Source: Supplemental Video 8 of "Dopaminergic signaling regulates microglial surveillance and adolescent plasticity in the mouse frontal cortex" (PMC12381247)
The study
The authors image microglia, the brain's immune cells, through a chronic cranial window over frontal area M2 in awake, head-fixed adolescent mice, and test whether and how they respond to activity of dopamine axons arriving from the ventral tegmental area (VTA).

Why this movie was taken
It is one of a set comparing mice given saline, quinpirole (D2 receptor agonist) or SCH23390 ("SCH", D1 receptor antagonist, 1 mg/kg i.p., about 15 min before stimulation). This is an SCH mouse. Cx3cr1-GFP x Th-Cre mice have GFP in microglia (shown in white; single panel). A Cre-dependent ChR2-tdTomato virus in the VTA makes the dopamine axons light-sensitive; no separate axon channel is shown. Blue light (473 nm) over the window: one train of 10 pulses at 50 Hz per minute for 10 min. Two-photon images were taken between trains. Each frame is a 10 µm maximum projection, 1 min apart, labelled from "0min SCH" to "10min Stim+SCH". Scale bar 20 µm.

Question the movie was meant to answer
With D1 receptors blocked, do microglial processes change in extent, shape or position during axon stimulation, and if so, how?

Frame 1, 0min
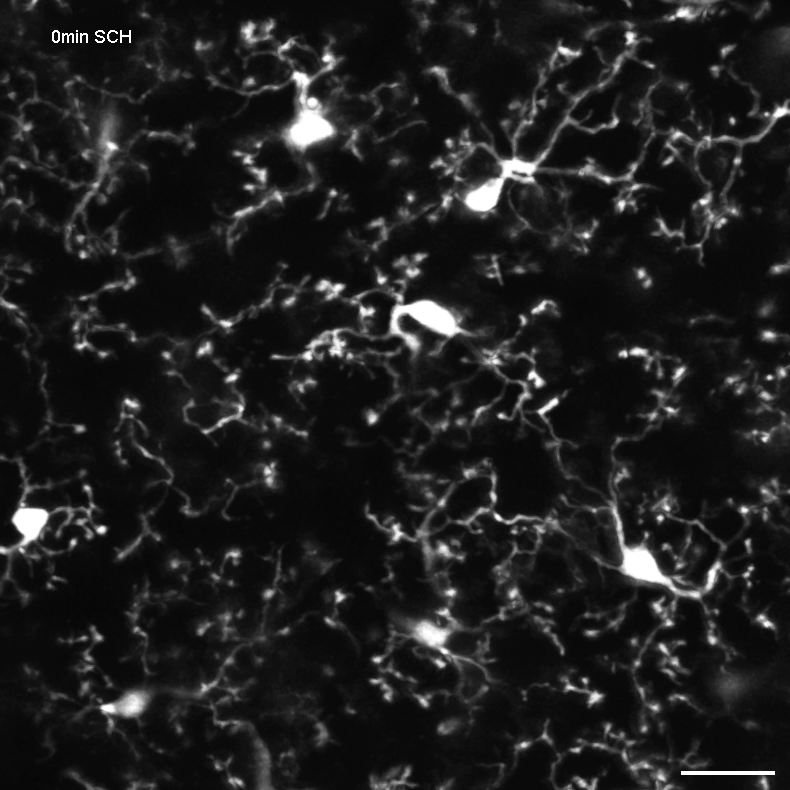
Microglia, reported by GFP from the Cx3cr1 locus, divide this patch of frontal cortex among themselves. Each holds its soma in place while actin-driven branches extend and retract over minutes, sampling synapses, axons and vessels. In other work, ATP/ADP acting on P2Y12 draws processes toward a source (PMC6700820), while noradrenergic tone in awake mice restrains surveillance through β2 receptors (PMC10925421), so these cells can read neuromodulators as well as damage signals. Here VTA axons, unseen but carrying ChR2, will be driven in bursts that should release dopamine. SCH23390 blocks D1-type receptors, so the experiment asks whether any process response needs that pathway. The drug is systemic, so a lost response could not by itself show whether the receptors that matter sit on microglia or on neurons.

Before the first stimulated frame, the microglia look homeostatic. About seven compact somata are spaced apart, each giving rise to a few primary branches that divide into thin twigs, many with knobbed tips. Arbors meet with little obvious overlap, and none is amoeboid or converging on a common target. Isolated twigs probably belong to branches leaving the 10 µm slab. A round body about 2.5 µm wide against the upper soma is filled with GFP, so it is more likely a bulbous process tip than an empty vacuole or a cup around cargo. D1 blockade has therefore not visibly collapsed the arbors, though one frame cannot reveal their motility.

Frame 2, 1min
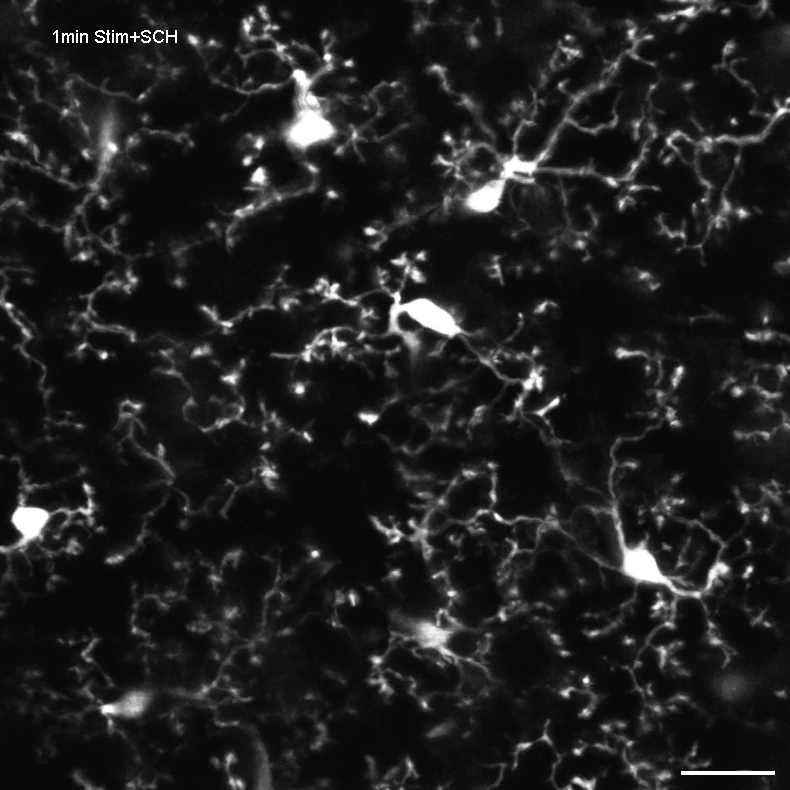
After the first bursts to the dopamine axons, the microglia keep surveying within their own territories, and no shared outward or inward response is visible. Somata and primary branches hold position while terminal twigs turn over, as expected when actin builds and dismantles fine protrusions on a stable scaffold. The central cell shows this mixture: one branch now runs more clearly from its soma to a brighter knot of tips, while twigs beneath the soma fade. A slight change in depth could produce part of that exchange. The clearest single advance is elsewhere: a bulb-tipped process entering from a microglia beyond the right edge reaches about 3 µm further in.

Beside the upper soma, the round body is still solid but now sends out a short bar, so it behaves like a mobile process tip rather than a vacuole.

Gains and losses look mixed, suggesting that D1 blockade leaves basal motility intact. One minute is probably too short to judge a slower extension response.

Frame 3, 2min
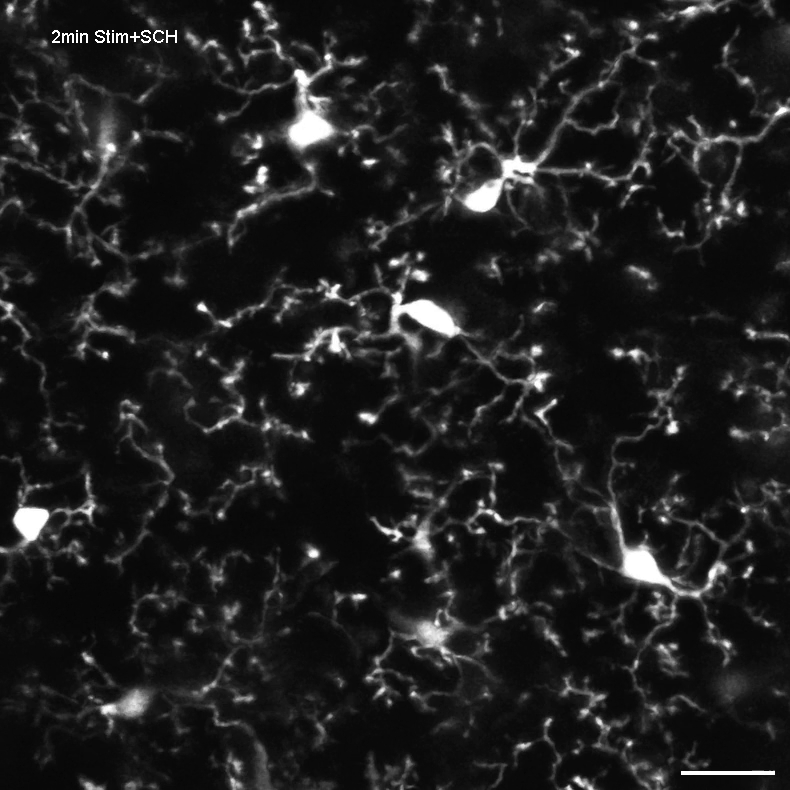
The microglia go on remodelling their finest branches around stable arbors, and two minutes of bursts to the dopamine axons under D1 blockade have produced no shared extension or withdrawal. Somata and primary branches hold position. In the central cell, the small bulb on a side twig near the knot of tips swells and brightens, and the processes beyond the knot look more continuous, while a neighbouring twig has dimmed. Its upper-right neighbour exchanges a tangle of knobbed tips for a clearer arched process, and a side branch from that arch has lengthened by about 3 µm since the start. Local actin assembly and disassembly probably drives these opposing changes, though small depth shifts could make some twigs look newly joined.

The solid body beside the upper soma has opened into a short T-shaped twig, which shows that it was a folded or bulbous process tip; nothing shows that it took up material.

Tip turnover therefore persists with SCH23390 present, but this movie alone cannot say whether blockade is preventing a net response or one has yet to develop.

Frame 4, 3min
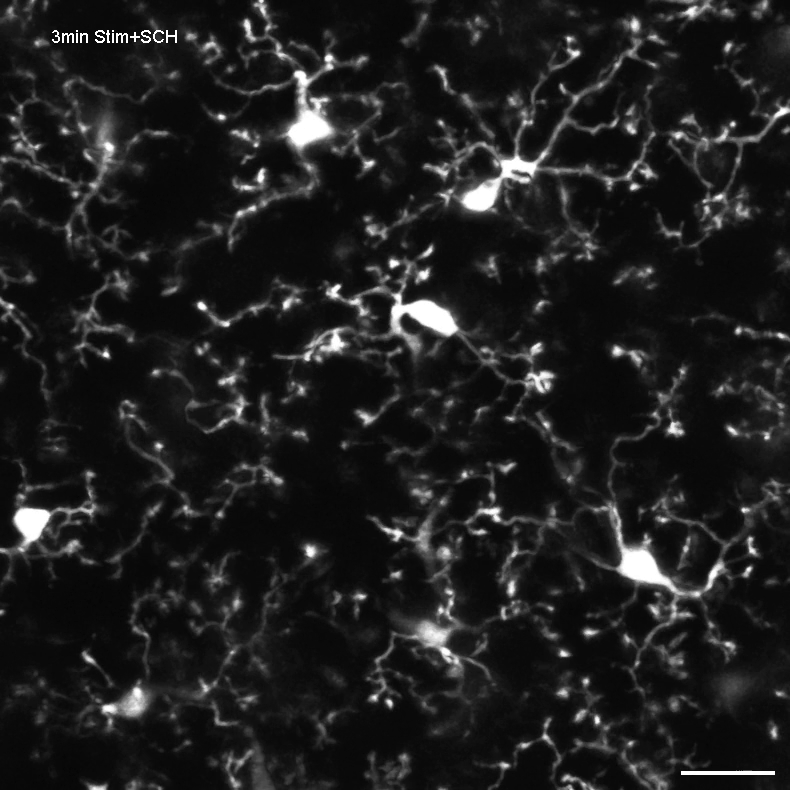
The microglia are still trading fine tips within a fixed framework, and three minutes of bursts to the dopamine axons under SCH23390 have not produced a net extension or withdrawal. Beyond the central cell's lower-right branches, a thick rod-like tip that had stood out since the start is lost, and bright material now sits further back along its stalk. This fits a tip emptying back into its process, though a turn out of the slab is possible. The nearby knot meanwhile opens into a small splayed cluster.

The lower-right cell keeps its soma and thick branches in place, but a thin arch on its inner side now appears to meet a neighbouring process, and a small nub stands on its soma. Overlap within the projected slab could mimic that contact. The upper-right cell shows a clearer knob-tipped branch toward the surrounding tissue: the side branch from its arch, still lengthening by 1 to 2 µm per minute.

The continuity beyond the knot has partly broken up, so the earlier joined appearance was probably a passing alignment or depth effect rather than lasting growth.

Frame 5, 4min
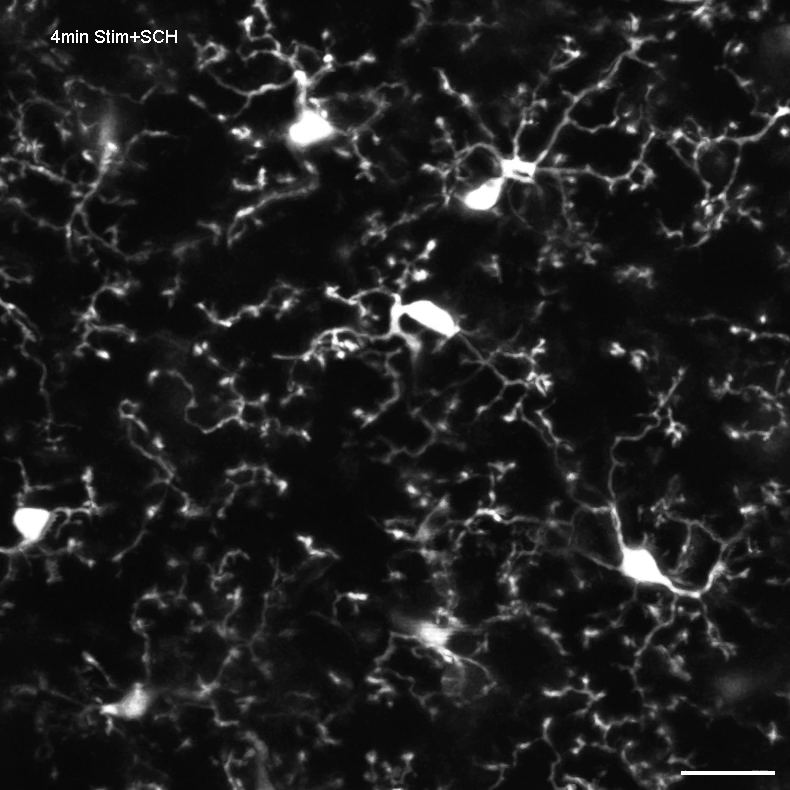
The microglia are still reshaping fine branches on stable somata, and four minutes of bursts to the dopamine axons under SCH23390 have not driven a coordinated extension or withdrawal. One long branch of the upper-right cell, however, has begun to shorten. Its tip has slipped back by about 1 µm this minute and 2.5 µm since the start, while GFP-filled cytoplasm gathers in two swellings along it, as expected when a process is drawn back rather than simply leaving the slab.

The clearest gain is beneath the central cell, where a twig that ended apart from the arbor now joins it through a continuous, winding process. So much length appearing together more probably reflects an existing process entering the slab than growth. The upper cell's descending branch dims next to the soma while its far segment stays put.

Tip remodelling is convincing elsewhere. An isolated bright tip in the lower left-centre has become an elongated, branched end, while the central cell's splayed cluster persists with rearranged tips.

The faint rounded outline below the lower-middle soma, about 9 µm across, has been there since the start and could be processes curving around an unlabelled cell body; engulfment is not shown.

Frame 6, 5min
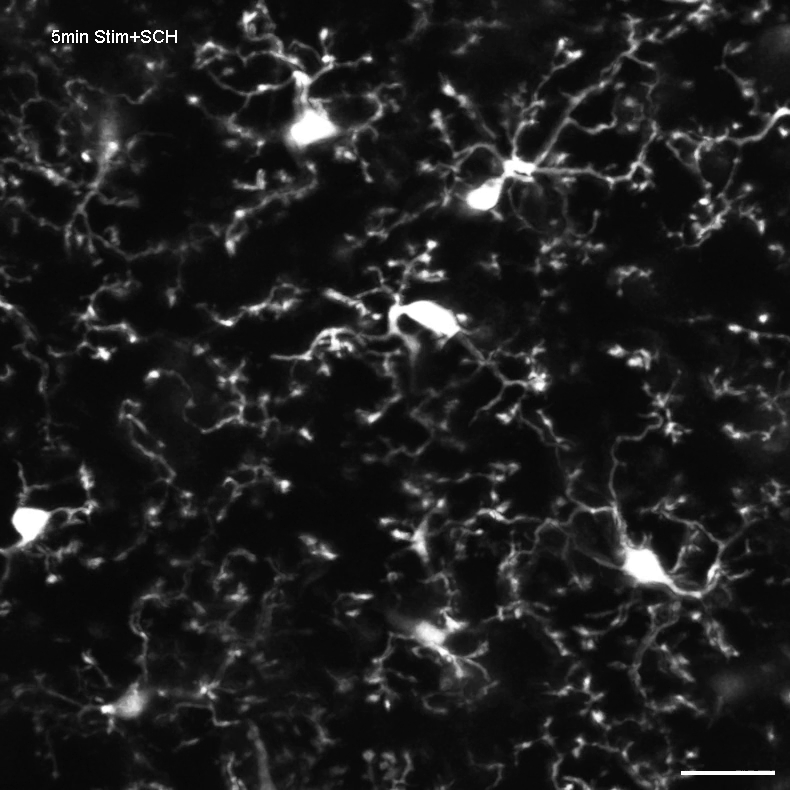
Halfway through stimulation, the microglia still show no shared extension or withdrawal under SCH23390, but single branches are making larger moves. The upper-right cell's long branch draws back by almost 3 µm this minute, its end collecting into a bright club. The side branch next to it has meanwhile grown to more than twice its starting length, about 6 µm longer. Opposite moves by neighbouring branches of one cell fit local control of the cytoskeleton better than a cell-wide command. A branch of the upper-left cell can now be traced for only half its length a minute ago; it may have withdrawn or left the slab.

The central cell also changes in both directions: a short hooked twig appears above its soma and a small bulb beside it, while the descending branch loses the knobbed part of its forked end and the splayed lower-right tips gather into a compact knot. The winding process beneath it keeps its course.

A bright flap some 4 µm long appears beside the lower-middle soma, probably a broad new protrusion. Remodelling evidently tolerates D1 blockade, but a small net change would need measured arbor area.

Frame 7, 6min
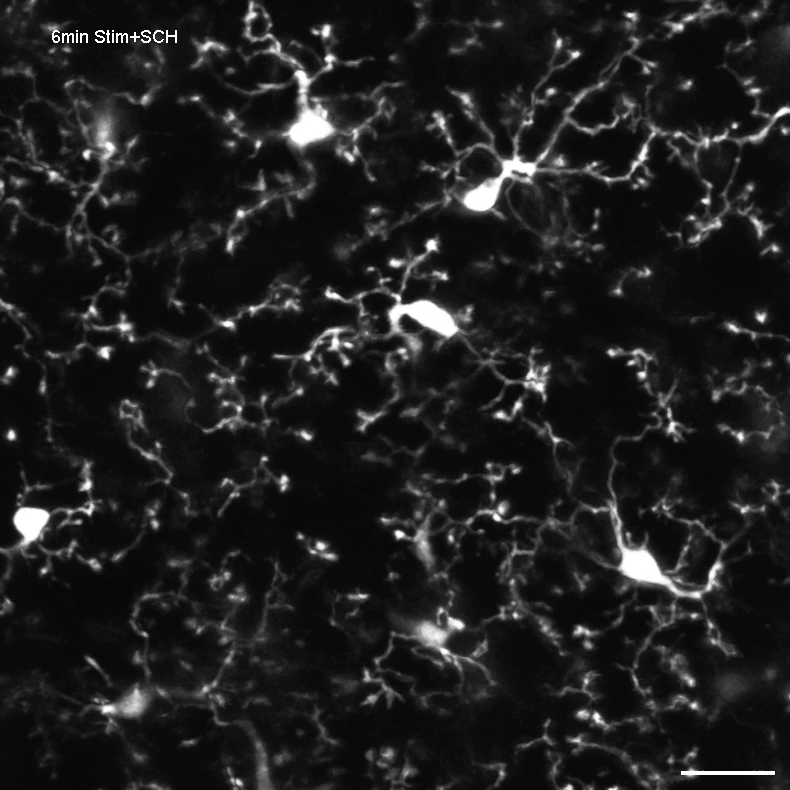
Six minutes into stimulation under SCH23390, the microglia are still probing locally around fixed somata, with no field-wide extension or withdrawal. The upper-right cell's long branch keeps drawing back, by about 2.5 µm more, and its remaining shaft brightens down to the base, probably because cytoplasm is moving inward. The process entering from the right edge has done the reverse, advancing about 8 µm since the start behind a bulbous tip.

The central cell's compact knot has reopened into a splayed cluster, so last minute's gathering was a reversible tip rearrangement rather than the start of retraction. On its other side, short finger-like twigs now stand out below the left-hand branch, while the small fork above its soma thins.

Above the lower-right cell, bright fragments have become an arched process leading down toward its ascending branch. The tip may have grown, but the fragments were already in place, so the link between them may simply have entered the slab.

The bright flap beside the lower-middle soma persists into a second minute. The small loop next to it has been visible on and off since early in the movie, so it is a standing process fold rather than a new cup; engulfment is not shown.

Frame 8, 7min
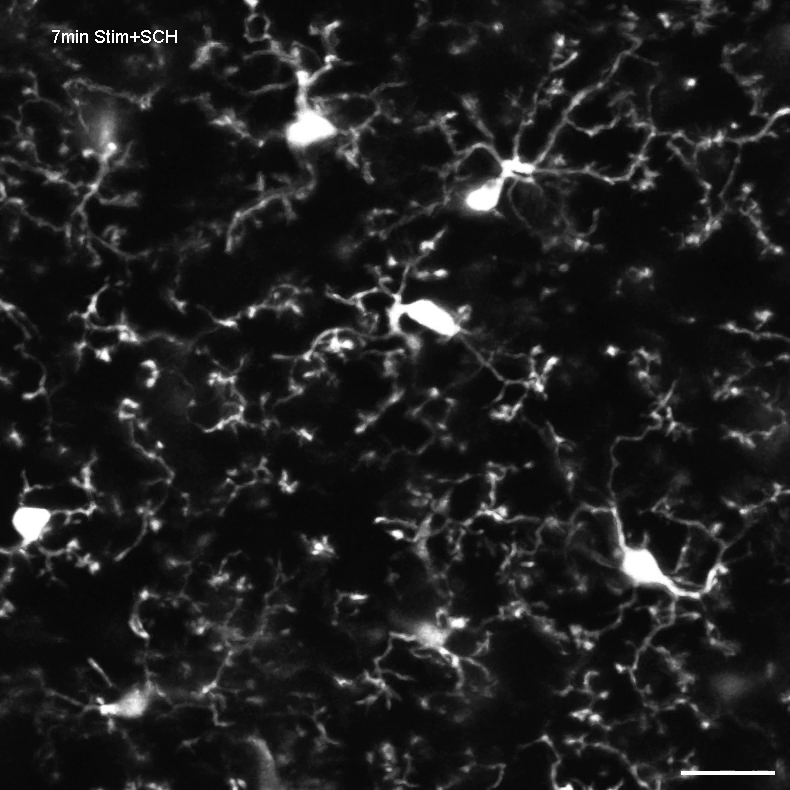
The microglia keep exchanging tips, and seven minutes of bursts to the dopamine axons under SCH23390 still bring no shared extension or withdrawal. The upper-right cell's long branch goes on retreating, by nearly 3 µm, and now ends in a blunt, frayed head at little more than half its original length. The central cell's splayed cluster spreads the other way: one tip becomes a brighter finger reaching 2 to 3 µm further outward, while another gathers into a compact clump. Above its soma, the knob-ended branch now carries a thin tip beyond its bulb. These differently directed changes fit separate sites of actin assembly and disassembly.

Above the lower-right cell, the arch breaks back into a bright spot and a separate cluster, so last minute's link was not lasting growth. Since several fine branches across the field also look fainter or broader, a slight depth shift probably explains much of this loss.

The loop and the bright flap beside the lower-middle soma both stay, so neither is a passing flicker. In the lower left, a process brightens into a thick crescent, though one frame cannot separate thickening from a change in depth.

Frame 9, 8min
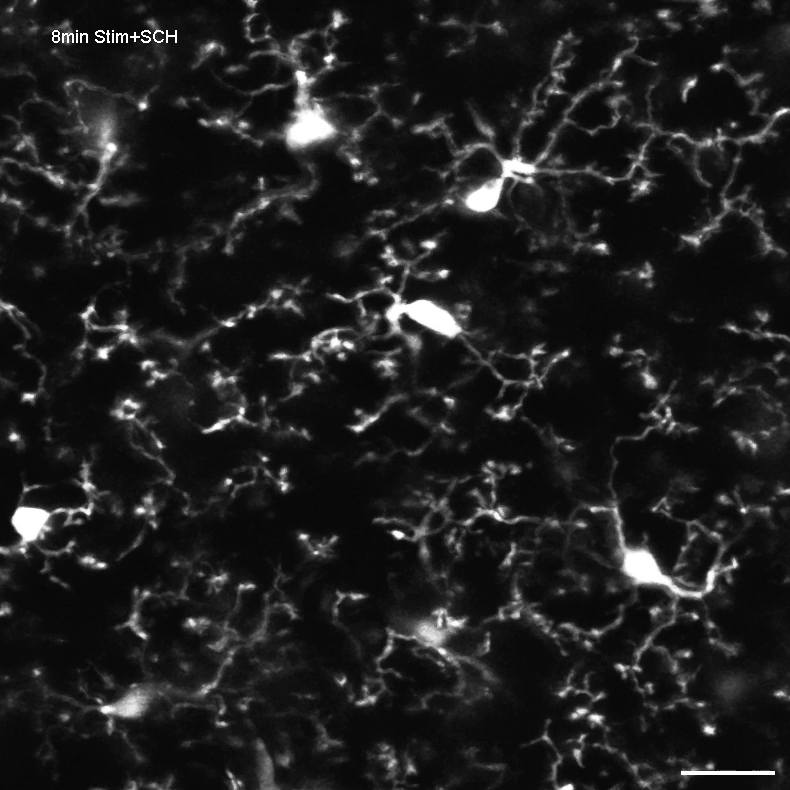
The microglia continue to probe locally around unmoved somata, and eight minutes of bursts to the dopamine axons under SCH23390 bring no shared extension or withdrawal. The upper-right cell's long branch makes its largest retreat yet, about 5 µm, leaving a short club near its base. Loss of a branch this thick probably needs its microtubules dismantled as well as its actin. A club-tipped twig above the lower-left soma also dwindles, by up to 5 µm, though fading could add to that.

The central cell's outward finger does the opposite: it reaches almost 3 µm further and slims from a club into a slender, small-tipped process. A thick tip drawing out this way fits actin-driven extension, although tilting into the slab could add length. Above its soma, the thin tip beyond the bulb dims, while a nearby separate bulb becomes a knobbed side fork, so the finger's growth is one branch's excursion, not a cell-wide response.

In the lower left, the thick crescent gives way to a thinner process with small branches, so its thickening was not sustained. Beneath the central cell, a short fragment becomes a longer arch, probably partly through a depth shift.

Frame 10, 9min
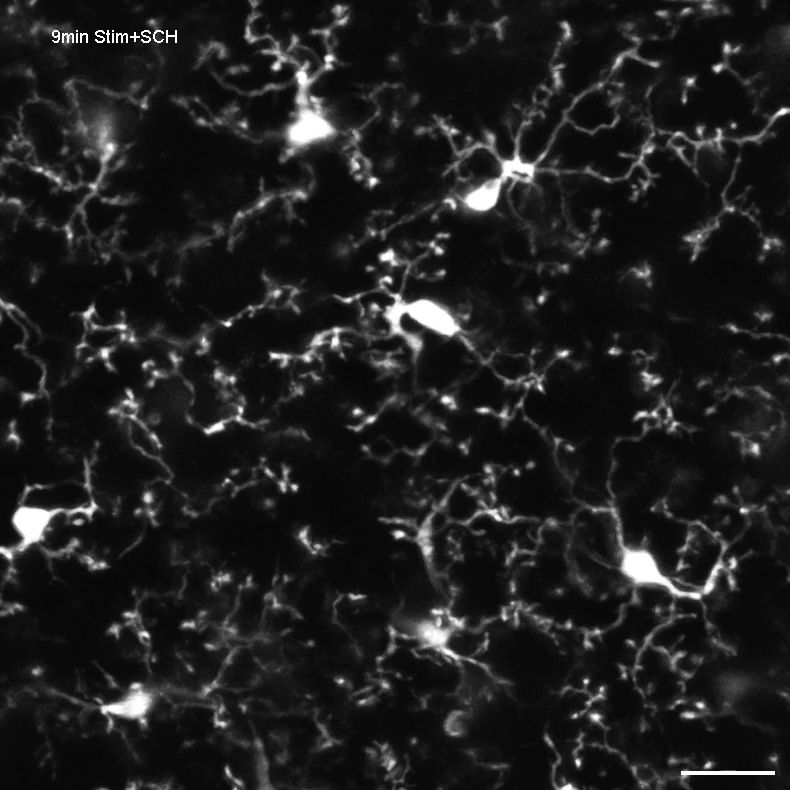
The slab has probably shifted slightly in depth this minute, exposing more of the microglial scaffold, so the striking gains need not mean growth. The lower-middle and lower-left somata brighten together, and a thick trunk tapers from the branch cluster above the lower-middle soma down toward it. Its upper part stood out in the same way at 5 and 6 min and dimmed in between, so it is a lasting branch that comes in and out of view, and the cluster probably belongs to that cell. A long thread also links the central cell's lower-right branches to the lower-right cell's territory, but pieces of its path were already visible, and overlap could mimic contact. Meanwhile the upper cell's descending branch fades near its soma.

The upper-right cell's long branch shrinks again, from about 9 to 6 µm. This is the same steady retreat as in the five minutes before, which a single depth shift cannot explain. The central cell's outward finger keeps its reach while nearby tips rearrange. A curved, cup-like profile appears below the lower-middle soma; it could be a process fold or newly sampled structure, and engulfment is not shown.

After nine minutes under SCH23390, single branches grow and retract without a field-wide net change that can be seen.

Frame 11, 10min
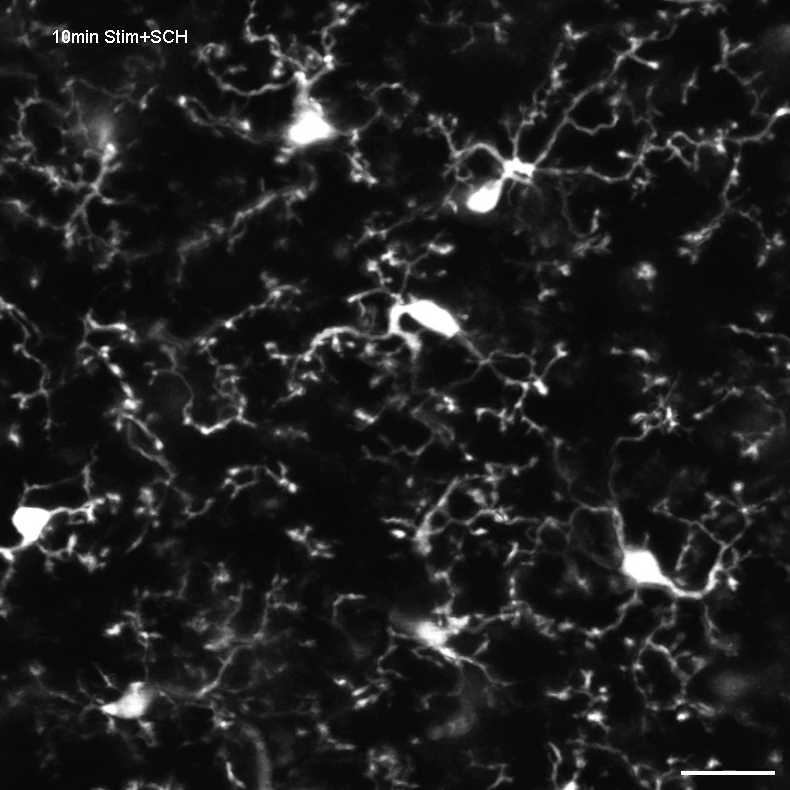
At the end of stimulation under SCH23390, the microglia are still turning over branches around fixed somata, with no field-wide extension or withdrawal. The upper-right cell has now lost nearly all of one long branch: only a stub of about 3 µm is left of 25 µm, most of it withdrawn since 3 min at roughly 3 µm per minute. The side branch beside it keeps the 6 µm it gained.

The thick trunk above the lower-middle soma has largely vanished again, leaving its upper stub and a thin strand. Dismantling a trunk in a minute is unlikely, and this one has faded and returned before, so it probably left the slab; the two deeper somata stay bright, however, so the whole slab has not simply moved back. The cup-like profile below that soma has lost its outline, weakening any case for engulfment.

Tips between the central and left-hand cells rearrange in place: a ragged branch end becomes a small ladder-like loop, and an isolated clump spreads into several tips. Nearby, bright swellings line up into a beaded process, though a change in depth could join them.

Motility thus persists with D1 receptors blocked, including whole-branch retraction. The absence of a shared response fits a D1 requirement, but only measured comparison with saline mice could support one.

